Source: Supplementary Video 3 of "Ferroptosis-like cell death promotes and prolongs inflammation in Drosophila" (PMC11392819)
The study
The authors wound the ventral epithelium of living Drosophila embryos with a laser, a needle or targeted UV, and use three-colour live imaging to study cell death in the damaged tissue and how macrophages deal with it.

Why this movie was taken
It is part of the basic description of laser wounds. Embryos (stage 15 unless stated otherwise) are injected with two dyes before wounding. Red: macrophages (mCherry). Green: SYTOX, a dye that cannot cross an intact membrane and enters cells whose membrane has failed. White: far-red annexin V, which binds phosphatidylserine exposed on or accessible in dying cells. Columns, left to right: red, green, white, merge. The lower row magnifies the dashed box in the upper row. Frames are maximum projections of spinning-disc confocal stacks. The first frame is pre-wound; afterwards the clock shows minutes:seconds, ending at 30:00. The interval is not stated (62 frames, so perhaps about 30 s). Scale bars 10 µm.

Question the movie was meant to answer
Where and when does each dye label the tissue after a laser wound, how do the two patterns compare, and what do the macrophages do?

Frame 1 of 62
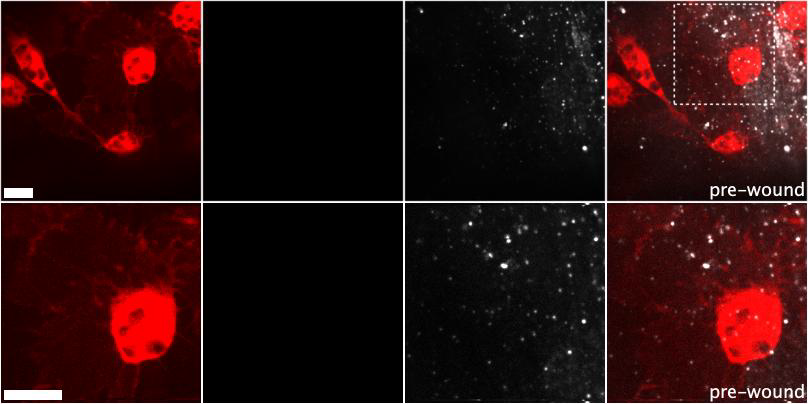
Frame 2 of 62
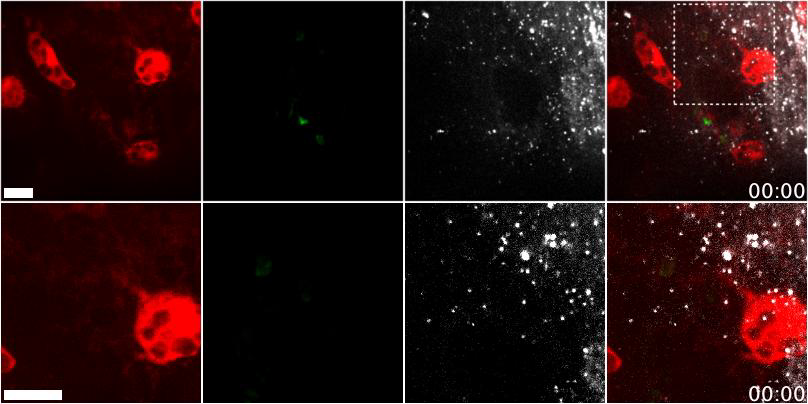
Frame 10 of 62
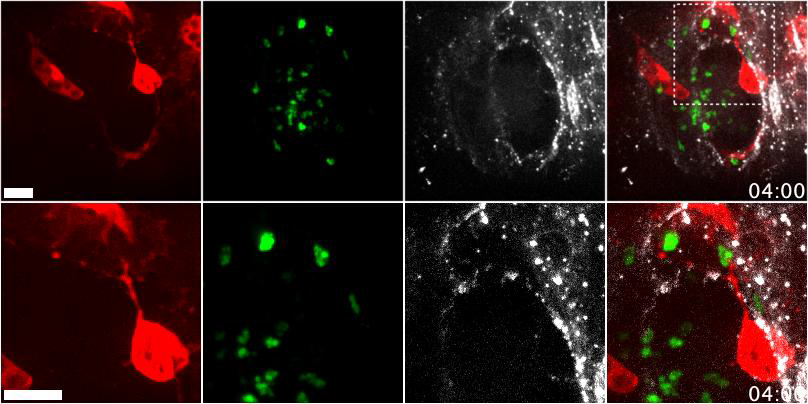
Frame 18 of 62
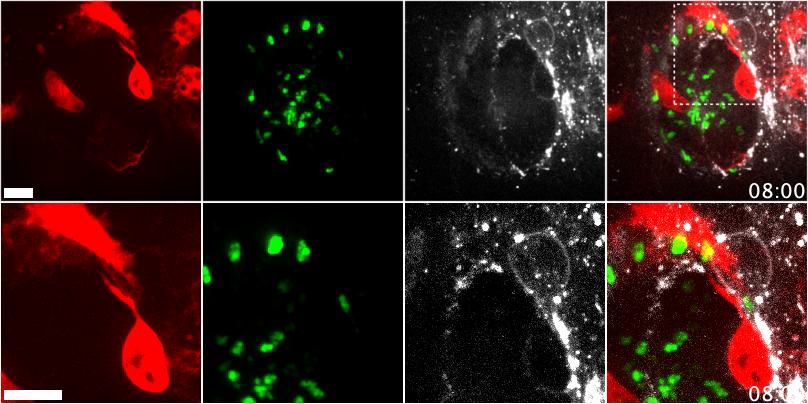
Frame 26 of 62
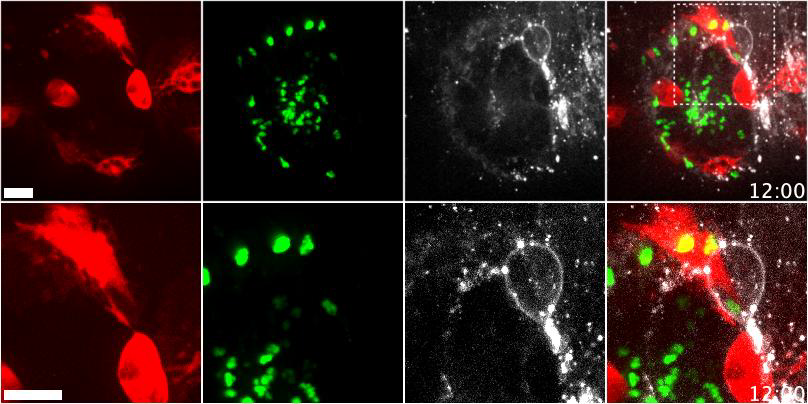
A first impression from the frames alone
A resident macrophage may be destroyed by the wound itself. Seen: this bright macrophage is dim at 0:00, a diffuse ghost at 1:00, and only faint fan-like or thread-like signal by 2:00-4:00, while the lone upper macrophage stays bright. A SYTOX nucleus appears close to its position by 1:00. Inference: the cell may have ruptured and leaked cytosolic mCherry, so some early SYTOX signal and debris could come from macrophages rather than epidermis. It could instead have been bleached by the laser, flattened, or carried out of the imaged depth; a macrophage body resolves in this area around 11:00-11:30 and could be the same cell returning.

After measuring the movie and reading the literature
Macrophage near wound fades, then probably returns
One macrophage beside a fresh laser wound in a fly embryo fades within a minute, but it still looked intact just after the wound, a faint moving outline stays at the wound edge, and a full cell body reappears in that outline about ten minutes later, so it was probably moved out of the imaged depth rather than destroyed.

The test that would settle this, the raw z-stack, is not available, so what follows concerns one cell in one maximum-projection movie.

A bright macrophage at the lower edge of the future wound is joined by a long process to another on the left. The reader saw it dim to a ghost and suggested it had burst. The dimming is real and local: of five macrophages visible before wounding it is the only one that fades inside the field. Two keep their peak brightness and two slide toward or off the frame edge. I therefore withdraw my earlier use of other cells as evidence for a general focus change.

Three things seen argue against destruction. At 0:00, after the laser shot, the cell is compact and vacuolated and has been pushed about 7 µm from the wound. After blurring at 0:30, the remaining signal sharpens again, forms fan-like protrusions and gathers into an arc on the wound edge. That arc overlaps its predecessor by at least 0.69 at every step from 0:30, and at about 10:30-11:30 a vacuolated body appears inside it, with none seen arriving from the side. In 2D this meets the first reader's own refuting test of continuous tracking.

The SYTOX nucleus is not convincingly this cell's. It starts 5-6 µm outside the body, touches the arc at 3:00-3:30, and then lies outside the returned body, which is nearly SYTOX-free. A dying epithelial cell of the wound rim is the likely source; this is inferred.

Several measurements go the other way or are weak. Summed red keeps falling for three minutes. The rim of the returned body carries more annexin V than its surround, perhaps debris, though none did at 0:00. SYTOX at 0:00 had barely entered any cell. A blur model fits diffusion as well as defocus, and no focus step served as a positive control. A replacement cell rising from below remains possible.

I judge survival about 0.8 likely. The cause is untested: local displacement beyond the 10-20 µm stack or flattening. By eye, 0 of 3 other movies shows early loss of a macrophage body.

The passages read and six figures opened do not mention the event; four searches found no matching report. No new finding is established. The joining process vanishes at 0:00 with both bodies present, but cutting was not separated from retraction. The practical point is that disappearance from a shallow projection just after wounding should not by itself be scored as macrophage death.

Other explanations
(a) This cell lysed and leaked mCherry, its remains persisting as the arc, about 0.08. For: fast local dimming of this cell alone, continued fall in summed red, annexin at the rim on return. Against: compact vacuolated body at 0:00, later sharpening and remodelling of protrusions, no rise in wound-interior red (46, 29, 25, 25 in frames 1-4; leaked dye could disperse, no positive control).
(b) The cell died or left and another macrophage took its place, about 0.12 in all (death and replacement about 0.07). For: the arc is thin at frames 14-20 and 2D overlap is not identity. Against: no body is seen entering from the side.
(c) Bleaching by the laser, about 0.03. Against: red falls again after the shot, between 0:00 and 0:30, then a bright body returns.
(d) Flattening or spreading instead of depth change: about 0.25 as the main cause, compatible with survival. For: fan-like lamella. Against: the summed signal in the box falls to about half, though a display threshold could hide thin sheets.
(e) Whole-field focus change: not supported, since left and upper cells keep their peaks.

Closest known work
PMC11392819 (opened, source) is nearest: same movie, dyes and laser wound; macrophages appear as responders; it does not discuss this cell. PMC2830251 (opened, passages): healthy hemocytes with dark vacuoles and thin lamellae lying superficially under the epidermis, the morphology seen here at 0:00 and on return; no wound killing in passages read. PMC3629559 (opened, passages): ventral laser wounds, hemocytes counted after 20 min; differs in not following the first seconds of single cells in the passages read. PMC6101747 (opened, passages): pupal laser wounds with much deeper stacks (25 slices of 3 µm) to include hemocytes; differs in stage and depth. PMC8060507 (opened, passages): embryonic macrophage wound responses; no lysis in passages. Four searches showed no title or opening on embryonic macrophages killed by wounding. What is left as new: nothing established.

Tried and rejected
Other cells as a focus control: I first read the left and left-edge cells as dimming together with this one. Tracking each body shows the left cell's peak is almost unchanged and the left-edge cell is leaving the frame, so I withdraw that support. Refocus at frames 40-43 as positive control: no sharpening found. Annexin V around the body: none above surround at 0:00, raised at the rim on return. Blur model: does not separate defocus from diffusion. Leaked red: no rise in the wound interior, 2-4 grey levels at the lower surround (19 to 21-23), no positive control. SYTOX inside body: negative at frames 2, 25, 27, 31, not testable between. Spot tracking after about frame 37 is near the panel edge and unreliable. Scripts in checks failed on an import; the scale-bar finder in a check picked the panel border and was replaced in a check.

